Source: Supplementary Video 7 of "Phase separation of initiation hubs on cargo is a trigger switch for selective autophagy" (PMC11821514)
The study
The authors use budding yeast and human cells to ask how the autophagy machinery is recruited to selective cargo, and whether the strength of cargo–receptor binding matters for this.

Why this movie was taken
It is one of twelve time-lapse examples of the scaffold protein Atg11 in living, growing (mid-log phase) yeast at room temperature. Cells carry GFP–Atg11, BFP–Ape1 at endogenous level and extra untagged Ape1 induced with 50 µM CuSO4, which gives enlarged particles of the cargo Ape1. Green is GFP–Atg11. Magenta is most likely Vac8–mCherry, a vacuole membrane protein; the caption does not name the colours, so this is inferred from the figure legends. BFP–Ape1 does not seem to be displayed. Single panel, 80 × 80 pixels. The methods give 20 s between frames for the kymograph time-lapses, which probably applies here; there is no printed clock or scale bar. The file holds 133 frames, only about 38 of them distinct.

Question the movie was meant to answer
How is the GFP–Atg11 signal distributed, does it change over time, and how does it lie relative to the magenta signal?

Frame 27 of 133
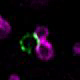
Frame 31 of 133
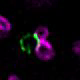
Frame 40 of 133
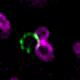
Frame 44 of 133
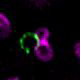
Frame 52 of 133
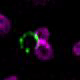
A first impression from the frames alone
Top coat loses Atg11 over minutes while the vacuole contact stays dense and the far side keeps its Atg11. Seen: the top band breaks and refills many times up to about frame 91. From about frame 104 it becomes thin and discontinuous. What remains is often at its contact end (frames 112, 118, 121, 129), while the contact stays bright and the far-side patch and basal spot persist. Notes scored single steps as reversible fluctuations, but over the whole movie the loss looks regional. Inference: fluctuating Atg11 may be captured preferentially at the vacuole contact from the adjoining top surface. Uniform bleaching does not fit, because other coat regions do not fade alike.

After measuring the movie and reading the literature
Atg11 coat dims as the cargo rolls
In one cell out of four measured, the top of a cargo particle's Atg11 coat fades over about a minute while the vacuole-facing side stays bright, but dimming of the whole coat plus a roll of the particle explain most of this, and the paper already shows this cell as a cluster-fusion example.

What cannot be tested comes first: no z-stack, no mark on the cargo, no photoconversion and no vac8∆ movie are available, so transfer of Atg11 from the top to the vacuole contact is neither shown nor excluded. All positive numbers come from one particle of four measured.

Atg11 coats an enlarged Ape1 particle that touches the vacuole. The first reader proposed that the top empties over minutes while the contact stays dense and the far side keeps its Atg11. I unwrapped the coat in each of the 31 distinct images. From the first five to the last five, the top falls to 0.37, the contact holds at 1.05, and far left and basal regions fall to 0.61 and 0.56, close to the whole ring at 0.63. So top loss and steady contact are visible, but the far side does not keep its Atg11. A separately encoded crop of the same particle agrees. The figure prints this cell at 54 and 56 s, so the movie lasts about one minute.

The particle also turns. The basal spot moves 18° clockwise and the coat away from the vacuole 10–20°. When windows turn with it, the top rises from 0.59 of expectation to 0.75–0.90, while the far left falls to 0.77–0.87; the contact keeps 1.23–1.50, but only 1.07 if the roll was 25°. The bright patch moves 29° more than the basal spot by its brightest bin, yet only 8° by its centroid. I therefore withdraw any firm claim of sliding.

Other measurements also speak against capture. Step changes are weakly opposed (top against contact, r = −0.26), and the contact gains about 390 units while shoulder and top lose about 6,060, though bleaching blurs that budget. In three other cells the contact share barely changes and no patch clearly shifts; two of these are weak tests. In Video 9, contact patch and opposite spot turn together, which supports rolling.

The best reading is overall dimming, a roll or tilt, and ordinary cluster movement beside a stable contact patch. The source paper already says that contact clusters are stable and brightest, lost without Vac8, and may gather the others; it shows an immobile contact cluster and labels this very cell as fusion beside the contact. Fig. 4 and Supplementary Note 1 add no Atg11 time-lapse. A referee's remark that clusters may just be moving around fits. What remains new is small: a regional measurement in one cell, and a warning that particles roll.

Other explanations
A. Capture of top Atg11 by the contact (first reader), about 0.15. For: contact is the only region to rise in fixed angles; steps are weakly opposed (top vs contact r = −0.26). Against: shoulder vs contact r = −0.12; shoulder and top together lose about 6,060 units while contact gains about 390, though bleaching blurs the budget; at frames 117→121, the step the figure calls fusion, top loses 923 and contact gains 175, within a step SD of 532; no contact gain in 3 other cells. Transfer was not tested directly.

B. Tilt or focus change as the main cause, about 0.15, likely a contributor. For: single focal planes, vacuole outline changes, magenta mean 15.3→9.4. Against: fitted radius stays within 0.3 px, which does not exclude tilt.

C. Compression artefact, under 0.05: Video 8 agrees.

D. Uniform bleaching alone, under 0.05: regional ratios differ. Selective exchange of fresh Atg11 at the contact cannot be separated from retention.

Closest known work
PMC11821514 (source, opened): same cell; stable bright contact, fusion and coalescence already stated. Left as new: only a regional measurement over the minute in 1 cell and evidence for particle roll, which argues for caution with fixed traces. PMC12674472 (opened, authors' commentary): hubs coalesce at the contact on induction; here cells are growing. PMC8664900 (opened, passages): Vac8 binds Atg11 and clusters at the cargo contact; passages read show no coat redistribution on one particle. PMC6899017 (abstract only): Vac8 anchors the assembly site in bulk autophagy; no cargo coat.

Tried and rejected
Compression truncation at the row-32 block edge: rejected by Video 8. Uniform bleaching alone: rejected by regional ratios. Anti-correlated steps as a transfer test: weak, not decisive. Repeat in Videos 1, 3, 9: none. My own earlier claim of a 25° slide beyond the roll: not robust, the centroid gives 8°. My earlier single roll of 15–20°: replaced by 10–20°, with results across 0–25°. The 20 s interval: rejected for 2 s from the figure's printed times.

